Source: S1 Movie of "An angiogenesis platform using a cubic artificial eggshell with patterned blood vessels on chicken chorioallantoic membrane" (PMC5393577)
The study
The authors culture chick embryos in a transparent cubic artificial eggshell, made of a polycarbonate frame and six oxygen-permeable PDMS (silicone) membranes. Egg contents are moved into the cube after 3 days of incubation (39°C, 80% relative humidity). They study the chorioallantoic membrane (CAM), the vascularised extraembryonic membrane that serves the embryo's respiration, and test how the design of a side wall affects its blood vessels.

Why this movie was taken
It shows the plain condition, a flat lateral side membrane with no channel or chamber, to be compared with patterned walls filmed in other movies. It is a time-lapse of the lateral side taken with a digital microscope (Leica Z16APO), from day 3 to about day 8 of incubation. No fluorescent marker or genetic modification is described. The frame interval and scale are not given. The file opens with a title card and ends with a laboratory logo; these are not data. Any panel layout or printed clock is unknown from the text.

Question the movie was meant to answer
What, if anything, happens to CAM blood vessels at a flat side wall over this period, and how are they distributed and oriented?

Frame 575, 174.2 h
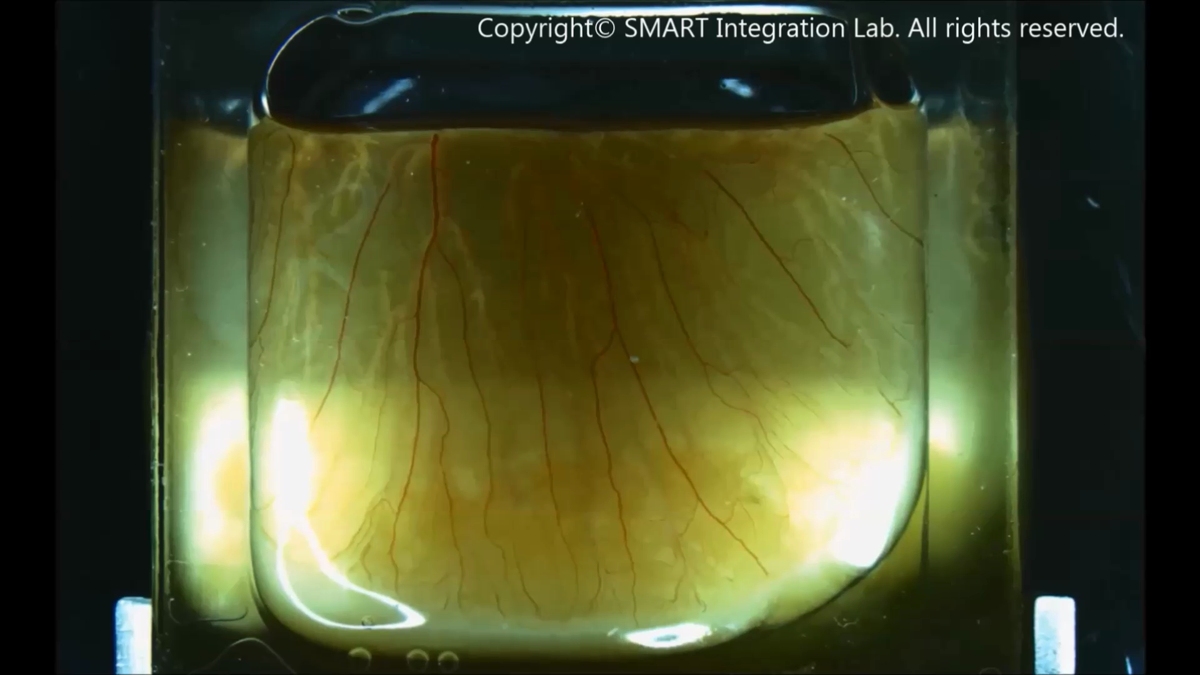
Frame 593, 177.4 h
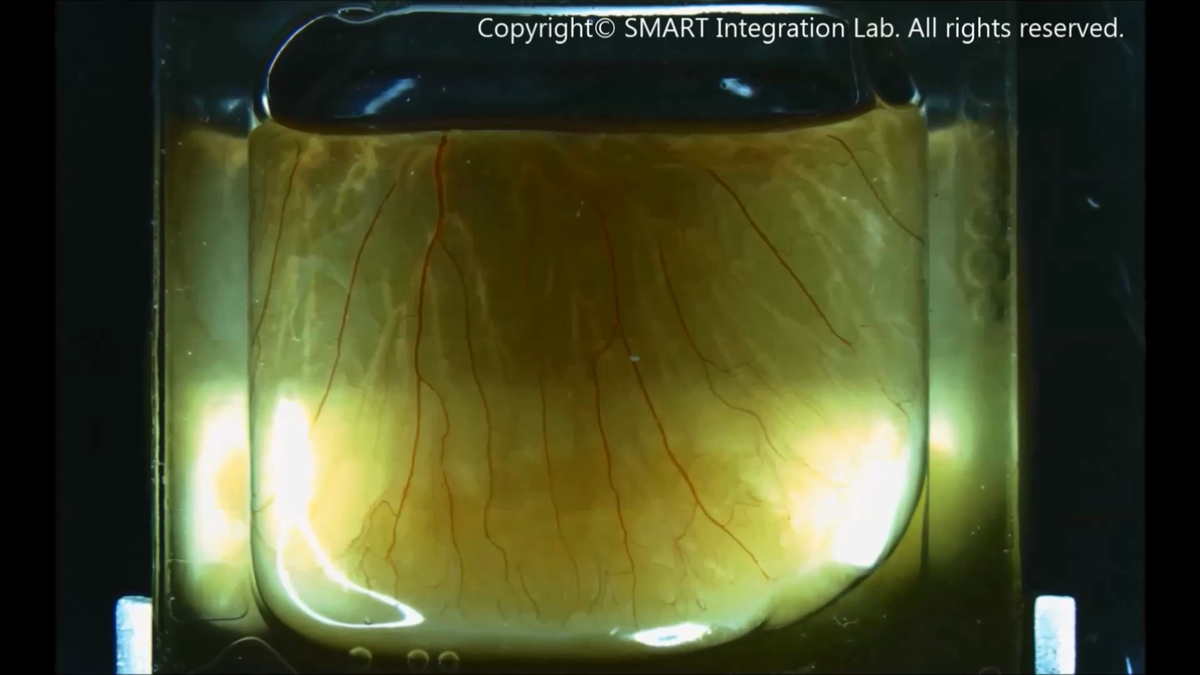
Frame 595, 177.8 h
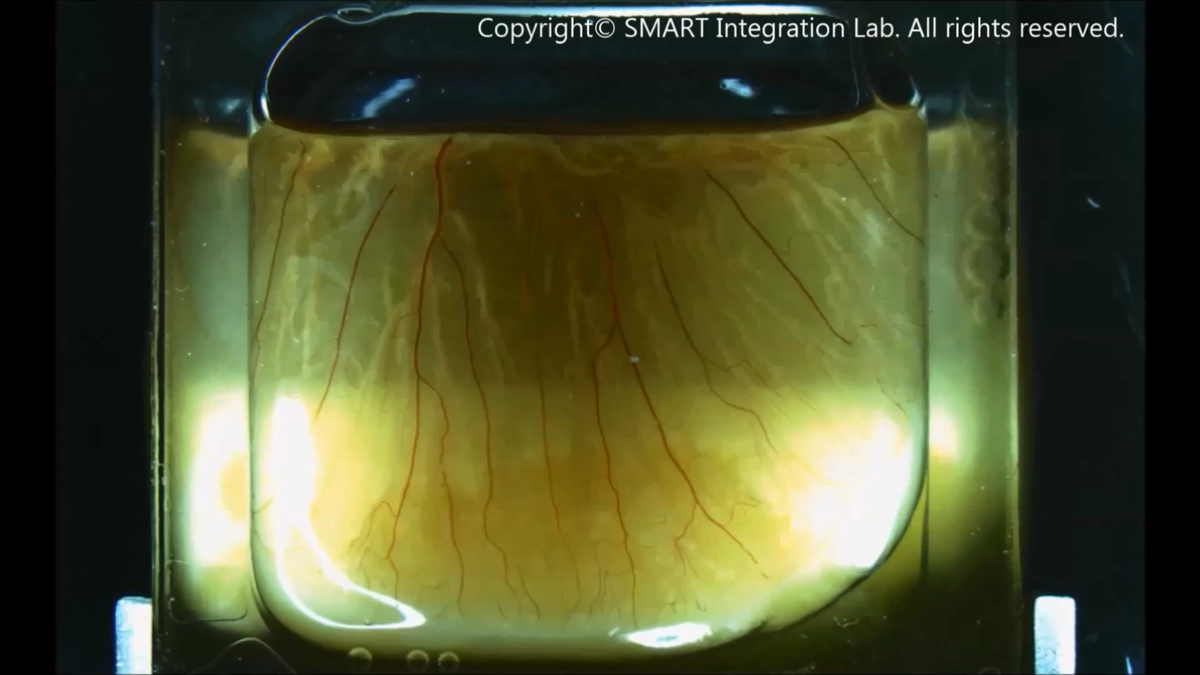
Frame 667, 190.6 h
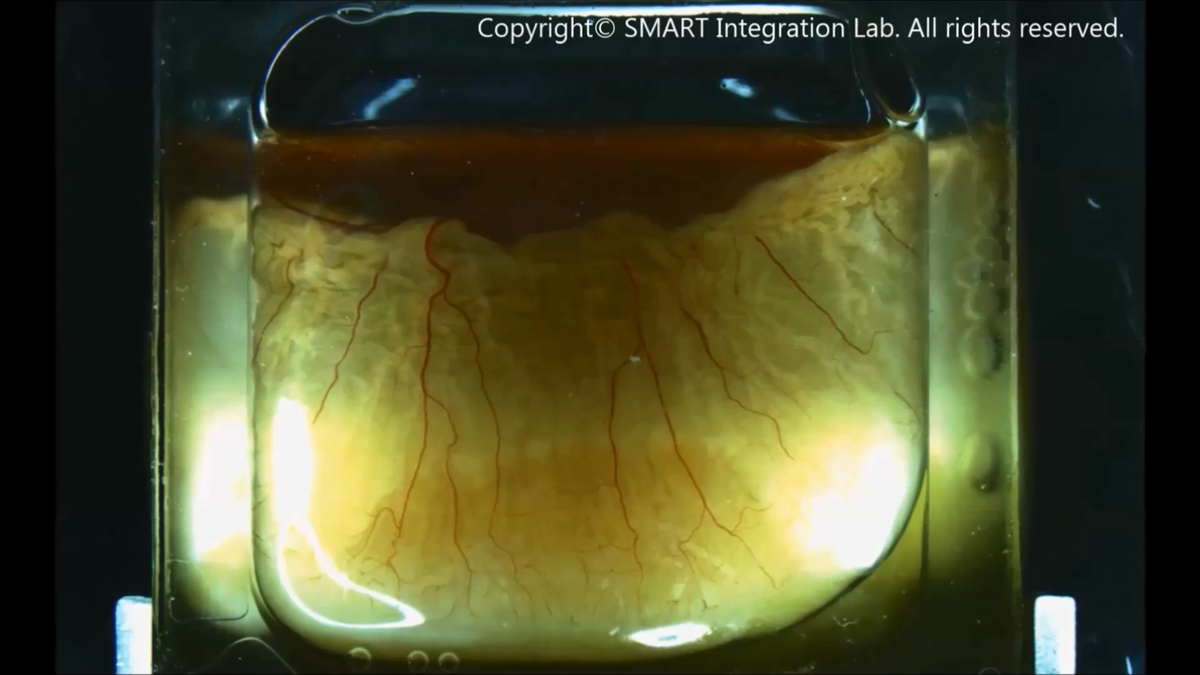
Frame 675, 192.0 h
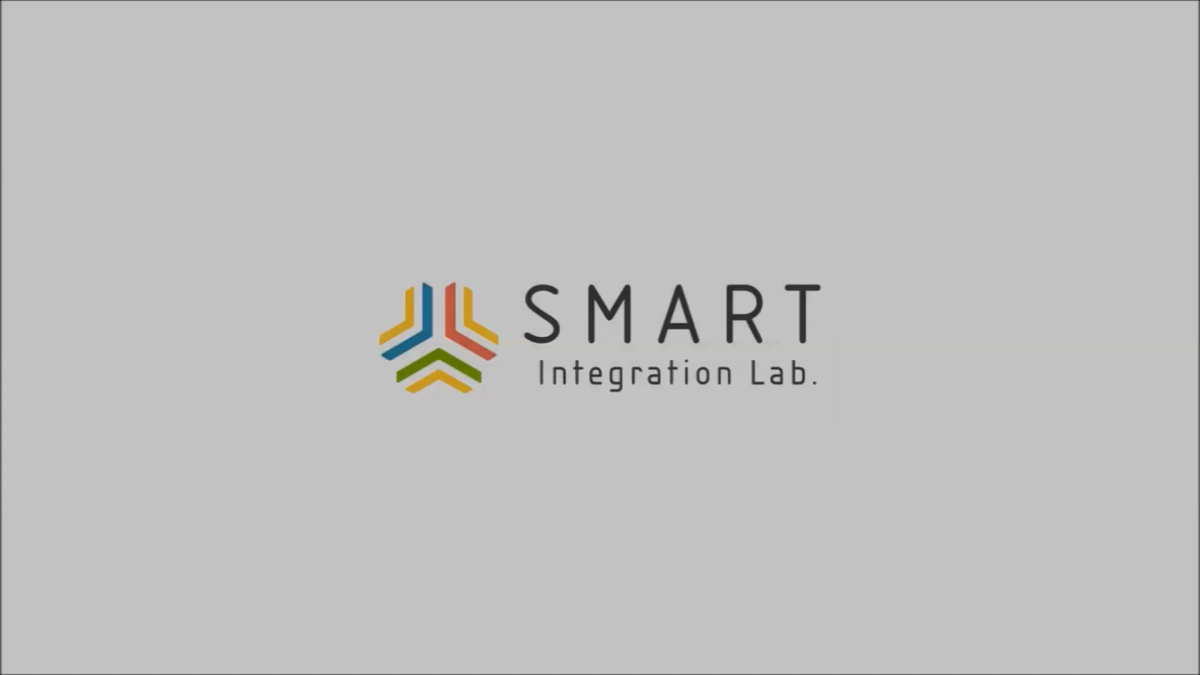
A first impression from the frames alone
A dark, level-topped layer replaces the upper yolk sac sheet, which crumples beneath it. Seen: a thin reddish-brown sliver appears under the surface at about 181.7 h and deepens quickly. The upper border of the vascular sheet becomes ragged and descends, one corner comes free and the other stays attached. The fluid surface stays nearly level, so the new layer occupies space the yolk had filled. Knowledge: in normal eggs the allantois enlarges rapidly at this age as it collects fluid, and yolk water is redistributed. Inference: the expanding allantois and its young CAM may be displacing the yolk. Bleeding or death of the embryo with leakage of haemoglobin could look alike. This is the largest late event and the background does not mention it. It decides whether the endpoint shows normal handover to the CAM or failure.

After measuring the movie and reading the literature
Fluid layer pushes yolk down at the wall
Around day 7 in two of two filmed eggs a reddish-brown layer wedges in along the wall above the yolk and pushes the top of the yolk sac down; in one of them it carries thick blood vessels and a bulging roof, so it is probably the swelling allantoic sac.

Heartbeat, flow, the content of the fluid and the identity of its membrane cannot be tested in these films, so the cause below is inferred.

In two of two eggs filmed from the side, a brown layer opens above the yolk sac at about day 7. In the flat-wall egg it deepens to about 80-110 pixels in the middle within some 60 frames, its area rising from a background of about 450 px at frame 605 to 42,000 px at 665. The upper border stays almost level while the lower border sinks. The yolk sac sheet does not slide as a whole: its top moves down about 14 px, its middle by under 1 px, and wall marks do not move. The top is squashed, and the main vessel bends into an S. The left corner clears at the end and the right stays attached. The first reader's description holds. Its clock does not: title cards were counted, and onset is nearer day 7.4 if frames are evenly spaced.

What is the layer? The second egg, behind a patterned wall, is the more telling. There, thick branching vessels lie inside the layer and its lobed roof bulges above the old fluid level at five of five columns. That suits an allantoic sac with its vascular wall, which ex ovo embryos fill from day 6 to 9 (PMC10302945). These decisive signs are present in one of the two eggs. In the flat-wall egg the roof is level, no vessel is plainly resolved, and the layer is redder than in the second egg. These count against simple identity. Its yolk sac trunk keeps its red contrast without net decline, though it dips at the end, and colour does not prove a beating heart. I put allantoic expansion at about 75% for this egg and bleeding or death at about 15%.

The paper does not describe the event in the passages and figures I examined. The biology is ordinary; what is left as new is the side view of the yolk sac being indented.

One consequence deserves a test. In the one patterned-wall movie, tissue enters the channel at frames 401-461, and has vessels running in from the yolk-covering sheet, before the layer appears at 555-571. The tissue called CAM in that channel may then be yolk sac with chorion. The missing allantoic layer in Fig 8 fits; the chorionic epithelium reported there limits it. One egg cannot settle this. Dye in an allantoic vessel, or histology with an allantoic or yolk sac marker, would.

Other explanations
(1) Bleeding or embryo death with haemoglobin in the fluid, about 15% for the main egg, about 5% for S2. For: redder colour and level roof in the main egg, late darkening; the authors' survival is about 80% at day 7-8 in patterned cubes (Fig 3a), so about 1 in 5 dies by then. Against: sharp lower border without visible plume or sediment, no net fading of the yolk sac trunk, a similar event in S2 with vessels inside. Vessel colour does not prove flow; blood-tinged allantoic fluid is possible and would combine both.
(2) Yolk water, sub-embryonic fluid or albumen layering on top, about 6%. For: level roof. Against: reddish colour; vessels and bulging roof in S2.
(3) Yolk sac retracting from the wall, with a red top-side membrane or embryo seen through clear fluid, about 3% as the sole cause; as an account of the colour it is compatible with the allantois.
(4) Imaging artefact, below 1%.

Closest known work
Nearest, opened: PMC10302945, ex ovo chick in a cup; allantois appears at ED5 and accumulates fluid ED6-ED9 while the yolk spreads. Same event and age. Left as new: only the side view, timing at a wall, and buckling of the yolk sac top.
PMC7594486 (opened): review, allantois-chorion fusion from ED4-5 to ED10; nothing found on yolk displacement.
PMC4359160 (opened): same group's earlier cube paper; distinguishes vitelline from chorioallantoic circulation and shows vessels spreading on walls day 3-7; no fluid layer in the passages found.
PMC4821564 (abstract only): CAM volume from E8. PMC13284325 (abstract only): in ovo versus ex ovo CAM.

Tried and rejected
Camera drift, focus and splice: wall marks stable, exposure step only. Whole-sheet descent: rejected. Heartbeat or flow from the time-lapse: sampling too slow, not attempted. S3: channel close-ups only. Vessel calibre: noisy (3-12 px), not used. Literature for yolk sac buckling under the allantois: seven searches, nothing found in titles and abstracts.

